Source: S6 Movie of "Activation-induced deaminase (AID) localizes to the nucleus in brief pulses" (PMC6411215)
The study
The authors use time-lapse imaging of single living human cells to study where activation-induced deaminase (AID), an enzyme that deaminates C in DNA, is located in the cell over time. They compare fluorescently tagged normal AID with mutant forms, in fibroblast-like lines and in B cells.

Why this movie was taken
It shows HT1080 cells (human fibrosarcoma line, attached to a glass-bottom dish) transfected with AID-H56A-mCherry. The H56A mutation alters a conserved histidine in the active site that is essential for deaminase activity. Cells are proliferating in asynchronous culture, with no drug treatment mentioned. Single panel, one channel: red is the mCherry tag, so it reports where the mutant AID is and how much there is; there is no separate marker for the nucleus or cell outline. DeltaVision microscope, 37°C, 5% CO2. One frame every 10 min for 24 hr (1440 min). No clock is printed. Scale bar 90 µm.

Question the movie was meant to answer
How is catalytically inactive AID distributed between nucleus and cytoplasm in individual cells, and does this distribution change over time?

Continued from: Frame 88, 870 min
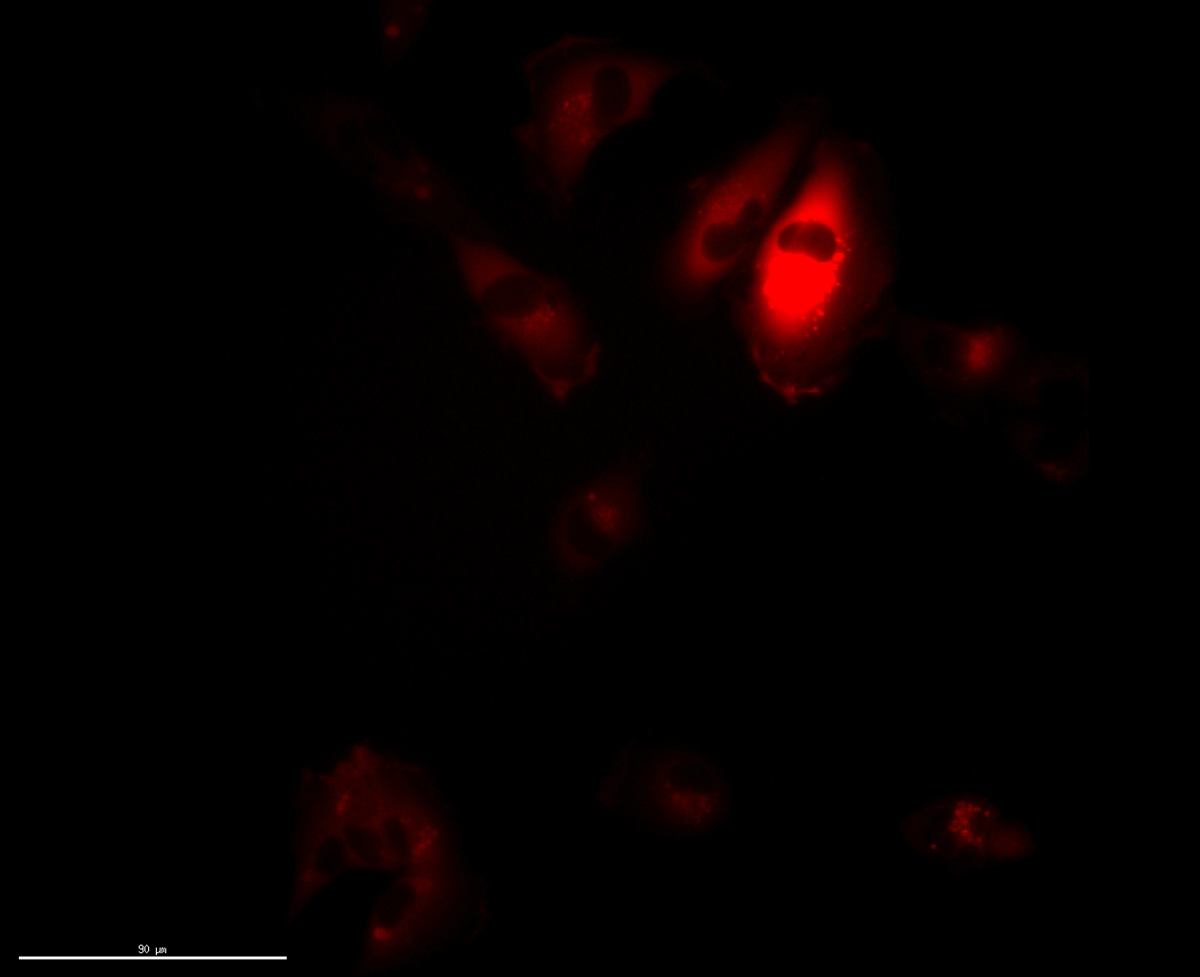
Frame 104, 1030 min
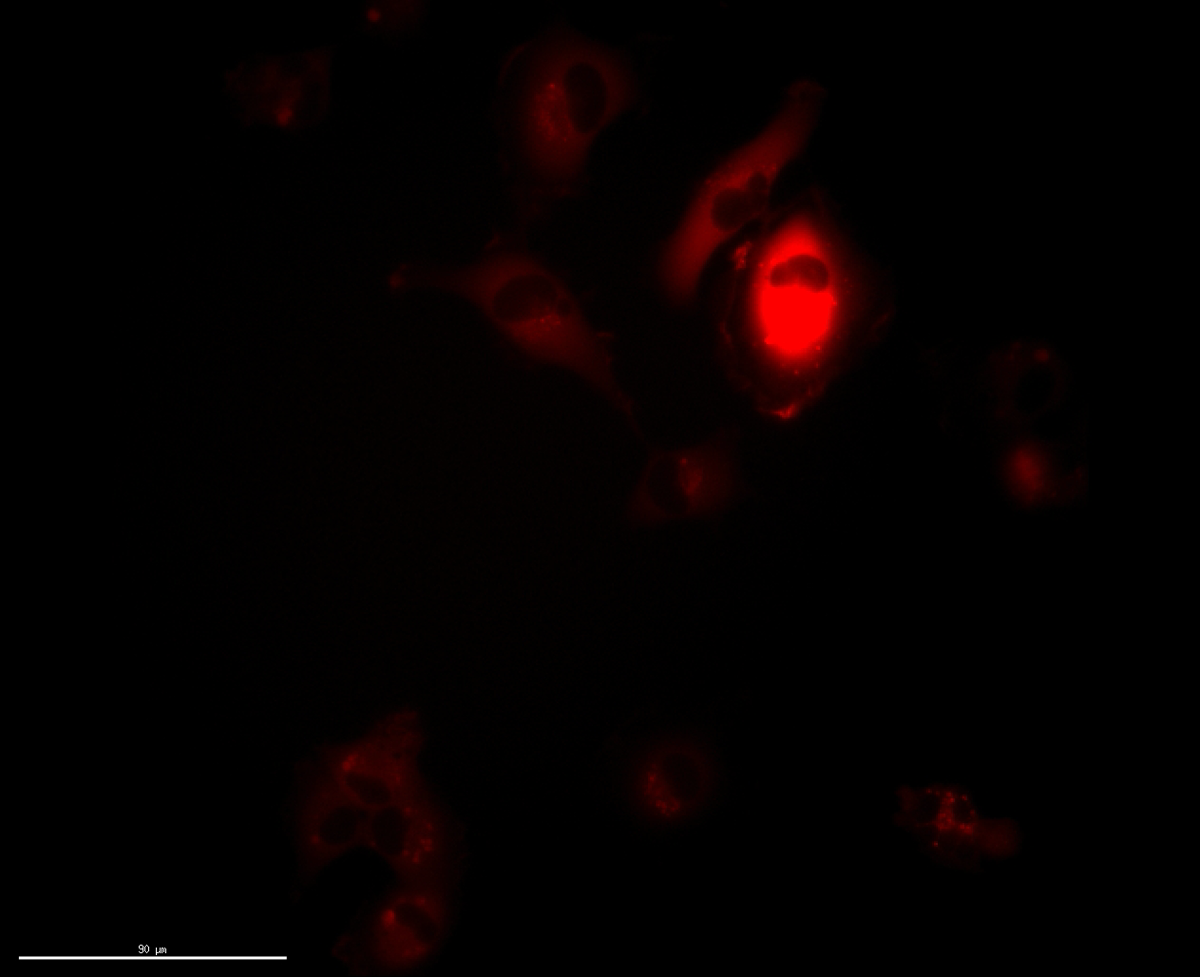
The brightest cell redirects its protrusions while keeping the inactive AID out of its nucleus. Its ruffles shift from the lower end to the side away from its upper neighbour by 920-950 min, then to the opposite flank from 980, probably as actin assembly changes sides. The slit between the two cells reopens by 980, and the neighbour narrows into a spindle by 1030. The bright nucleus passes from two lobes to a bean-shaped shadow, supporting a fold over one nucleus.

The left cell sends a thin process to the lower early daughter by about 980-1000 min, while both nuclei stay dim.

In the group of four, the lowest daughter draws together as a compact cell with its own dim nucleus, while its three relatives stay in a patch with three dim ovals.

The dead cell's core moves about 40 µm and slides past the dark nucleus of the right-edge cell. It stays with its host's own cluster of small puncta and fainter nucleus, so the host has probably not changed. Such faithful transport favours engulfment or firm attachment.

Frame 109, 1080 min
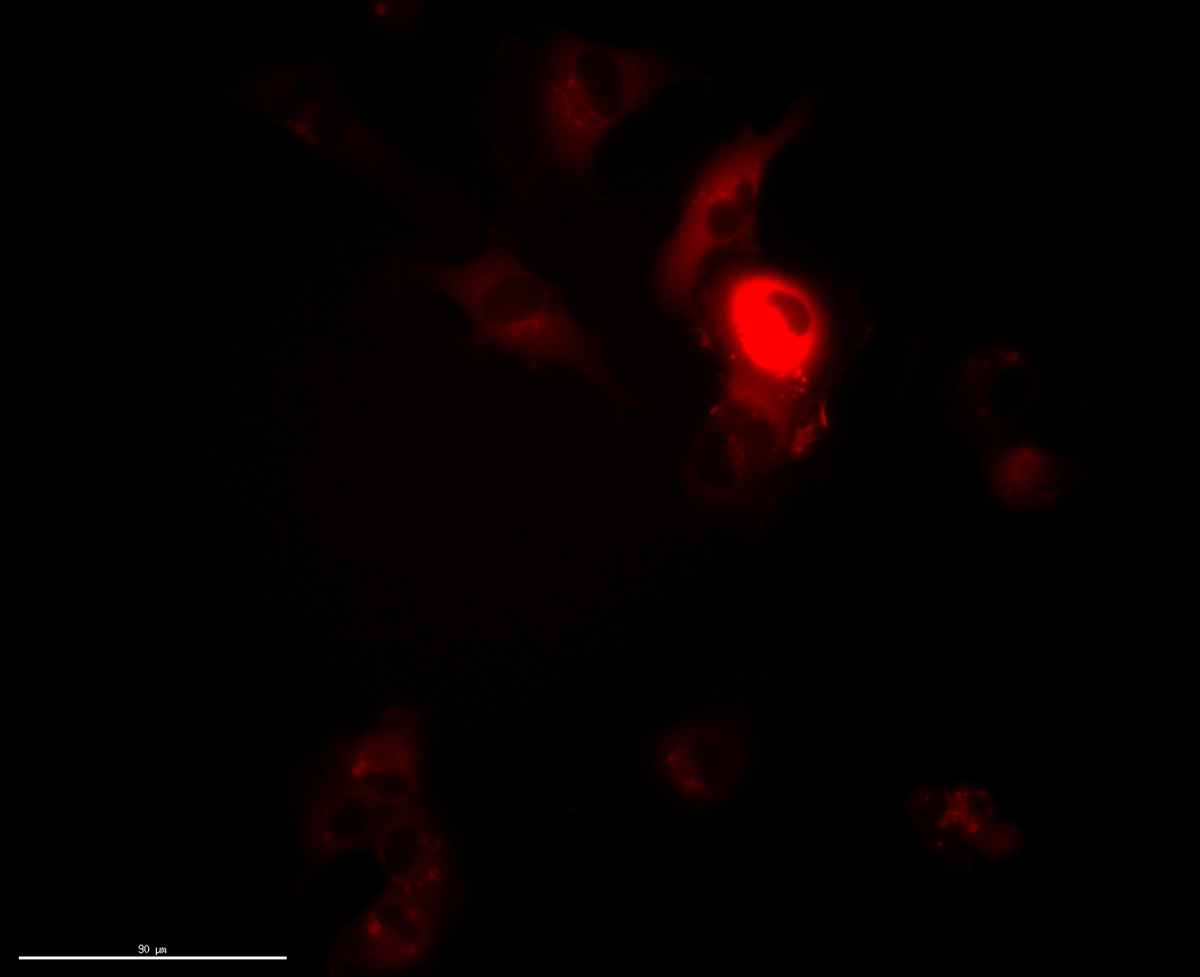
The left cell's nucleus fills with inactive AID within one 10-min interval, the clearest nuclear entry so far outside division. Its nuclear signal rises by about two-thirds from 1030 to 1040 min to match the cytoplasm, stays high at 1050, falls by 1060 and is back to its earlier level by 1070-1080. Area and total tag hardly change and the perinuclear puncta stay sharp, so thickness and focus are poor explanations. The small dim oval beside the nucleus disappears at the same time and later returns, as a connected lobe would. A burst of import or a brief envelope tear could admit the protein; CRM1 export or nuclear degradation would then clear it. The cell's thin link to the lower early daughter is lost by about 1060.

The brightest cell turns its protrusion toward that daughter. A lamella builds on its lower side from 1060 and meets or overlaps the daughter by 1070-1080. The bright streaks are more likely folded ruffles than AID recruited to the membrane. Its bean-shaped nuclear shadow tilts but stays dim.

A faint cell near the top edge, probably progeny of the early division there, elongates and shows more than one dim oval. Elsewhere inactive AID remains mainly cytoplasmic after 18 hours.

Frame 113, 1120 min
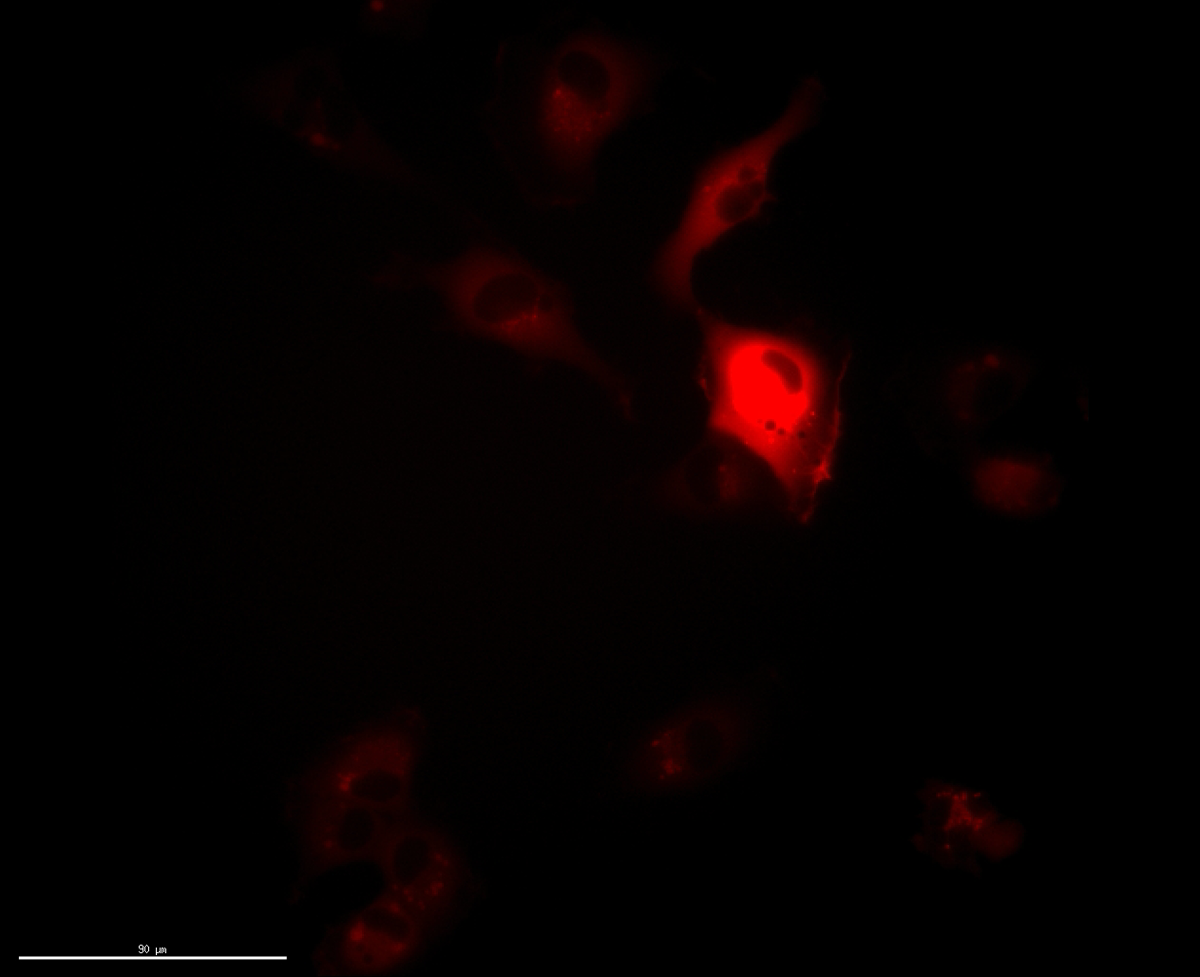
The brightest cell crawls about 20 µm into its new front, so the turn noted at 1080 min has become net movement. Its lamella thickens and runs past the lower early daughter with a smooth, concave border, while ruffles persist along the opposite flank. Its rear draws away from the upper neighbour, reopening the gap, with a narrow contact still apparently joining them at 1120. Actin-driven protrusion and rear contraction probably work together here.

Round, AID-free compartments appear in the lamella. A large one is visible near the ruffles at 1090 min, and two or three smaller ones lie closer to the cell body by 1110-1120. They are probably macropinosomes, fluid swallowed by closing ruffles and then shrinking as they move inward. HT1080 cells carry activated N-RAS, which favours this uptake, but 10-min sampling cannot track individual vesicles.

The dead cell's core loses its sharp peak and becomes a broad, granular mass in its host by 1090-1120. Break-up inside a phagosome would fit, though focus may contribute.

The bean-shaped nucleus stays dim throughout, as do other resolved nuclei, so fast migration brings no visible nuclear entry here.

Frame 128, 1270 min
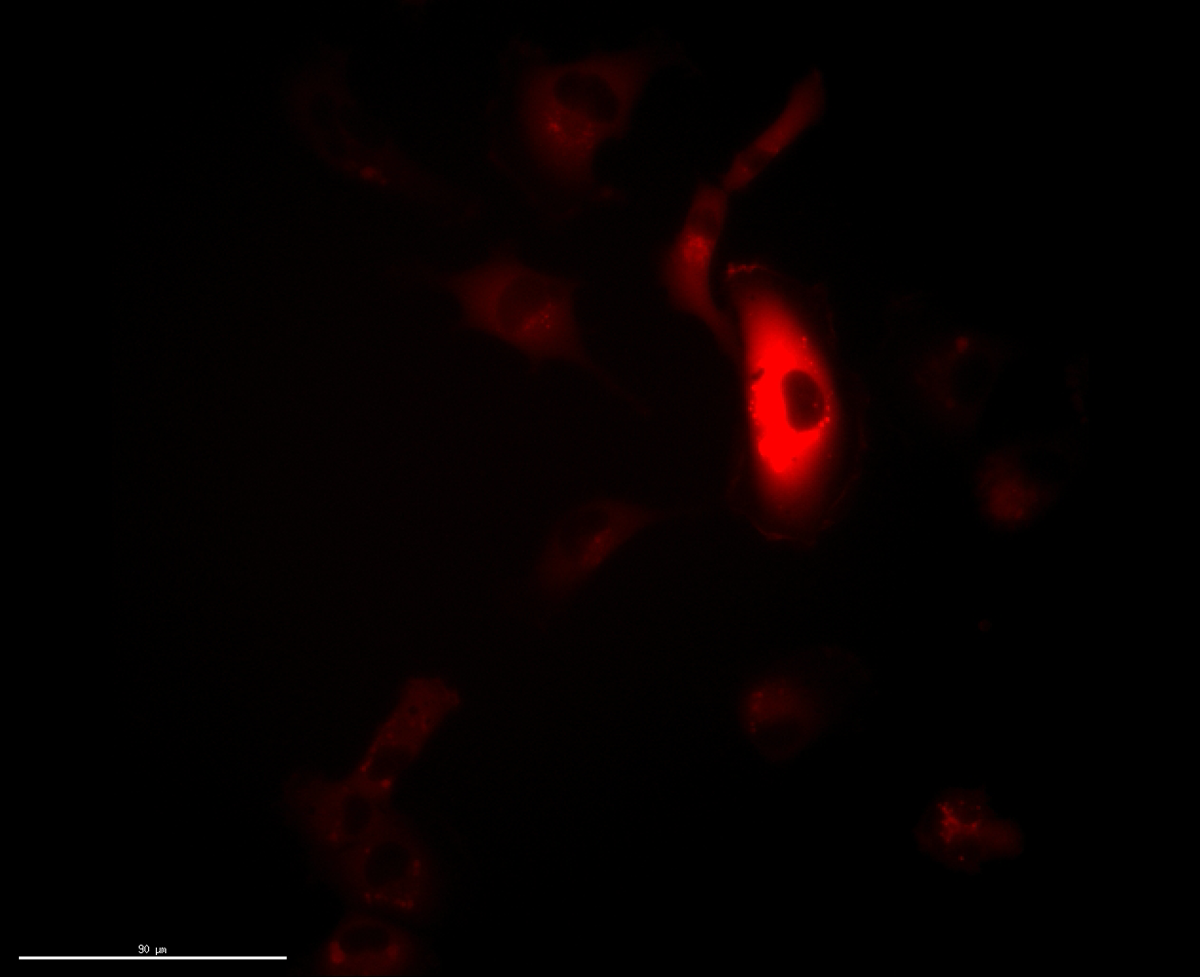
The upper neighbour divides, giving the clearest view yet of how the inactive AID travels through mitosis. Its nucleus is still dim at 1160 min although the cell is already contracting; by 1170 it is lemon-shaped with no shadow, tethered at both ends by thin processes, probably retraction fibres. It is round by 1180-1200, furrows at 1210 and is two daughters by 1220. Envelope breakdown would let AID mix through the cell without import, and its abruptness in a cell already thick argues against a merely hidden nucleus. The daughters separate along the mother's old long axis and respread along it by 1240; in other cells, retraction fibres orient the spindle and guide respreading. A dim nucleus appears in the lower daughter by 1240 and in the upper by about 1260, so exclusion returns 30-50 min after furrowing, as in the earlier divisions. The mother's suspected lobe or micronucleus did not prevent division.

The brightest cell, freed of contact by 1170, elongates and ruffles around its edge. Its nucleus opens into one dim oval, supporting overlying cytoplasm as the cause of earlier notches. AID-free vacuoles persist along its flank, so they are not simply shrinking as I suggested.

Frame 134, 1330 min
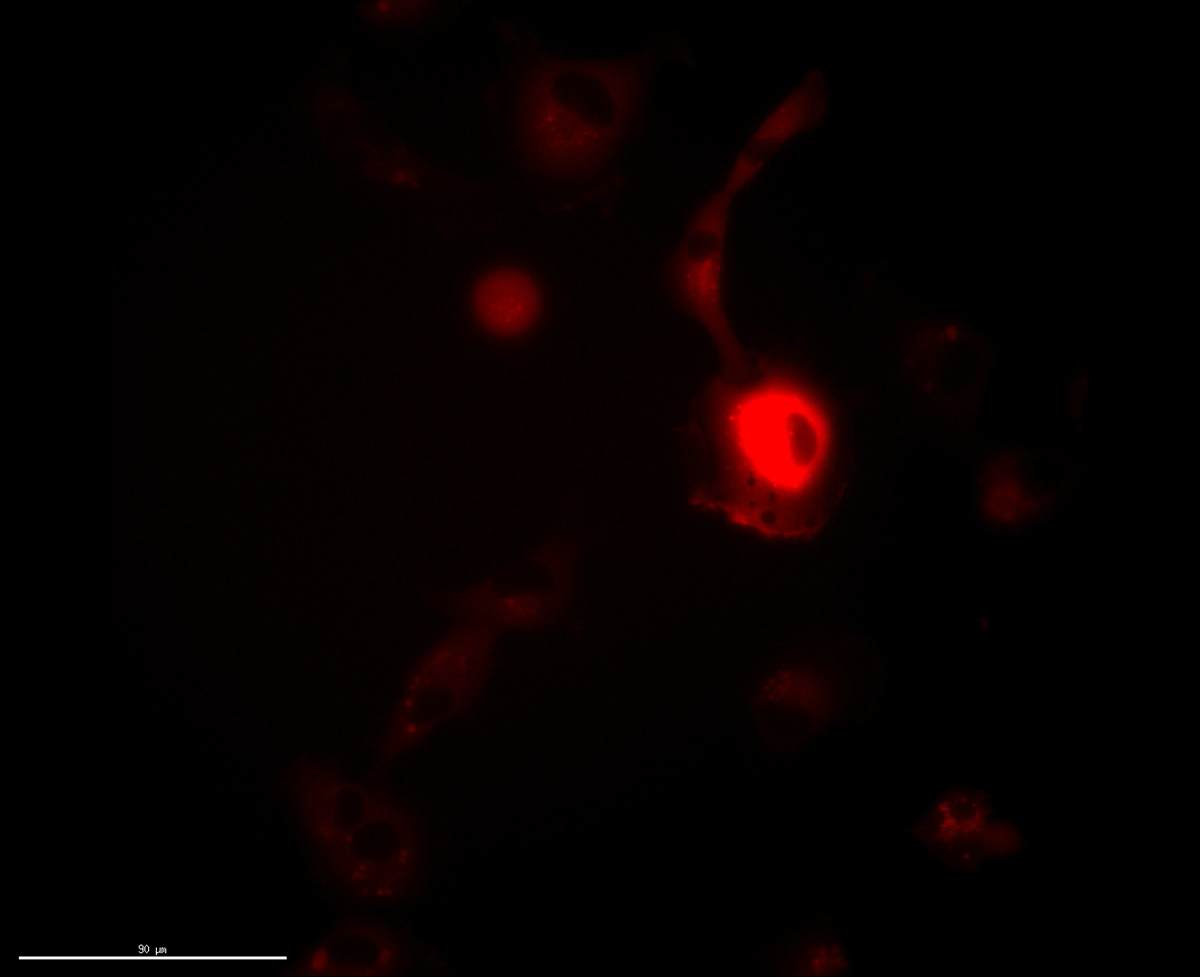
The left cell rounds up, probably for mitosis. It is spread at 1270 min, pulls in its processes to a lemon shape that still holds a dim nucleus at 1290, and is a sphere without a shadow from 1300 to 1330. The mutant AID now fills it almost evenly, as expected if the envelope has opened and cytoplasmic protein mixes in without import. Earlier divisions spent a similar time round, but no daughters are visible yet.

The brightest cell shortens into a compact oval while its ruffling travels from the left flank at 1290-1300 to the lower end by 1320-1330. AID-free vacuoles appear just behind the ruffles at both sites, supporting macropinocytosis. Its nucleus narrows but stays dim.

The lower new daughter now shows a sharp dim nucleus, confirming that exclusion is restored after division, and a narrow neck still seems to join it to its sister. The lower early daughter crawls away to meet an elongating member of the group of four, and both nuclei are dim ovals.

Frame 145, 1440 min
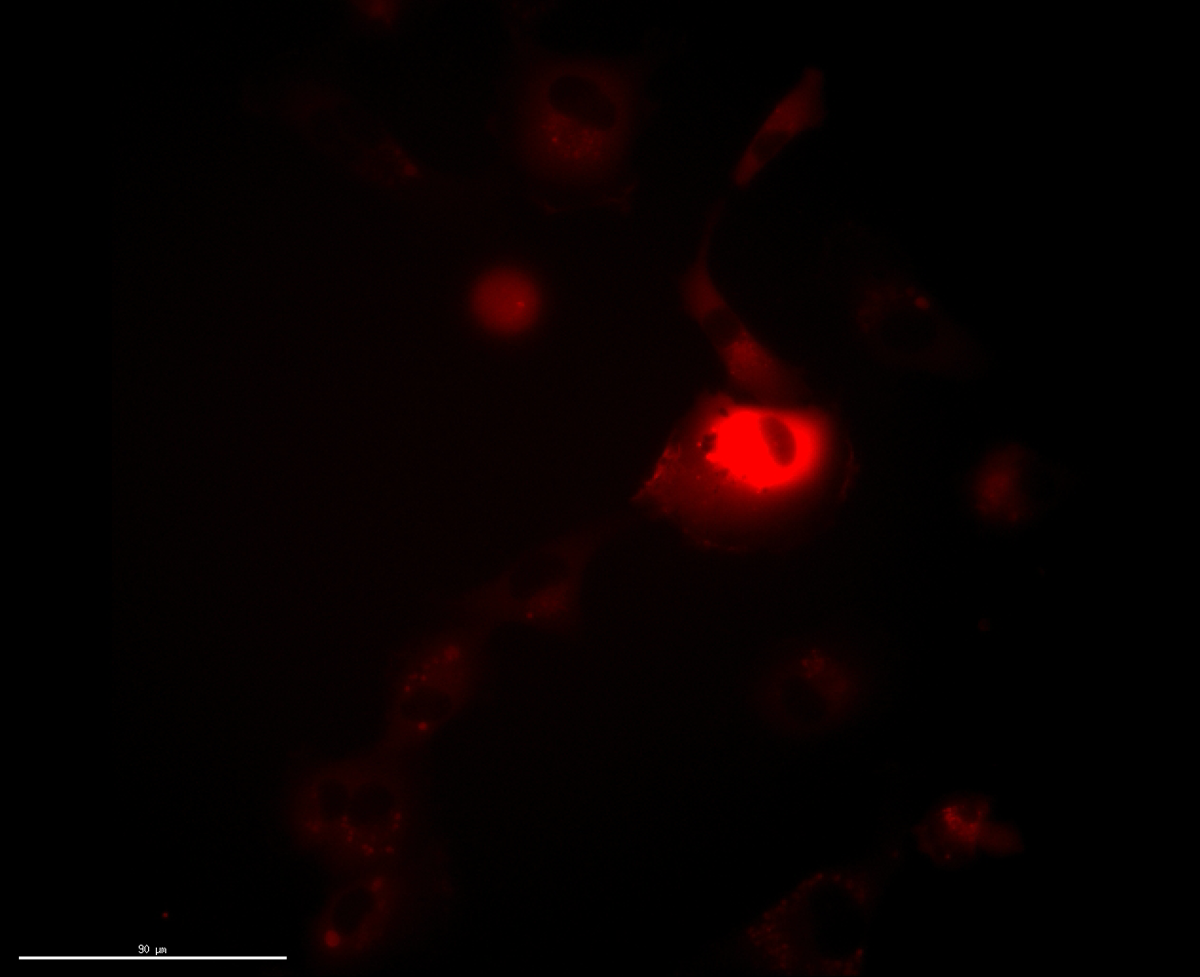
The left cell is held up in its rounded state. It has been a sphere for at least 140 min, from 1300 to 1440, against roughly 40 min in the first division, so my expectation of a normal mitosis looks doubtful. Mitotic delay, detachment or early death are all possible; the retained tag argues against rupture, and its even AID signal cannot prove an open envelope.

The recent sisters pull apart, their neck thinning from about 1400 min to a barely visible thread, probably a stretched bridge nearing or past abscission. Both keep dim nuclei, the lower one's shifting toward the brightest cell as its body moves there.

The brightest cell's vacuoles cluster beside the cell body by 1370-1380 min, consistent with inward macropinosome traffic, while its lamella extends a point toward the lower early daughter's process.

After 24 hours, inactive AID is mainly cytoplasmic in every resolved interphase cell, but not constantly so: the spread cell near the top and the left cell each let it fill the nucleus briefly and cleared it within about an hour. Neither cytoplasmic residence nor this clearance requires deaminase activity. A direct comparison of such episodes with normal AID needs matched movies.

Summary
AID normally shuttles: in other work it is imported, exported by CRM1, retained in cytoplasm and degraded faster in the nucleus. Here the catalytically dead H56A form stays mainly cytoplasmic for 24 hours, while these HT1080 cells crawl, repolarise and ruffle.

Two things interrupt this. The first is mitosis. Five cells divide: one below the central cluster (about 110 min), one at the top edge (120), both members of a side-by-side pair (about 630 and 710-720) and the brightest cell's upper neighbour (1210-1220). Each loses its nuclear shadow within one 10-min interval, probably by envelope breakdown, and dim nuclei reappear about 20-50 min after the daughters separate.

The second is brief nuclear filling without division, in the spread cell near the top (30-40 min, probably again at 130) and the left cell (240 and 1040-1050). It arises within 10 min and clears within about an hour, with little change in total tag.

Not every rounding ends in division. The puncta-rich cell rounds by 330 min and loses about nine-tenths of its signal by 440, probably by rupture. The left cell is still round at 1440.

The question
The movie answers this largely. Inactive AID is mainly cytoplasmic in individual cells; the frames at 0, 340, 560, 1080 and 1440 min show it, most clearly in the brightest cell. The distribution does change over time: it evens out in mitosis and is restored in daughters, and in at least two interphase cells the nucleus briefly fills. At 1040 min the left cell's nuclear signal rises by about two-thirds to match its cytoplasm while area and total tag stay nearly constant, so a thicker cell does not explain it. Catalysis is required neither for cytoplasmic residence nor for clearing the nucleus.

The movie cannot tell regulated import from a transient envelope tear, or export from nuclear degradation. Without a nuclear marker or optical sectioning, low nuclear levels stay uncertain, and sampling every 10 min could miss shorter episodes. In a companion movie of normal AID in HT1080, spread cells also show dim nuclei at sampled times, and one dividing cell loses its shadow while still flat; the brief episodes were not compared.

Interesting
1. The nucleus fills suddenly and empties slowly in two interphase cells, more than once in each. I am fairly sure of the entry, unsure of its cause. HT1080 cells undergo transient nuclear envelope rupture (PMC8657813), which would look like this; pulsed import or paused export would too. An NLS-tagged second colour would separate them, since only rupture should spill it into the cytoplasm. Leptomycin B and a proteasome inhibitor would separate export from degradation.

2. Exclusion survives high expression. The brightest cell keeps a dim nucleus from 0 to 1440 min, so export and retention may not saturate at this level. Plotting nuclear/cytoplasmic ratio against expression, with a nuclear marker, would test it.

3. Some rounded cells stall or die: the puncta-rich cell (330-440 min) and the left cell (1300-1440 min). A living early daughter then carries the dead cell's bright core for hours until it breaks into a granular mass, which suggests engulfment. Mitotic arrest, detachment or imaging stress could explain the losses; with so few cells, I am unsure. H2B imaging, a caspase reporter, and untransfected and mCherry-only controls would distinguish these.

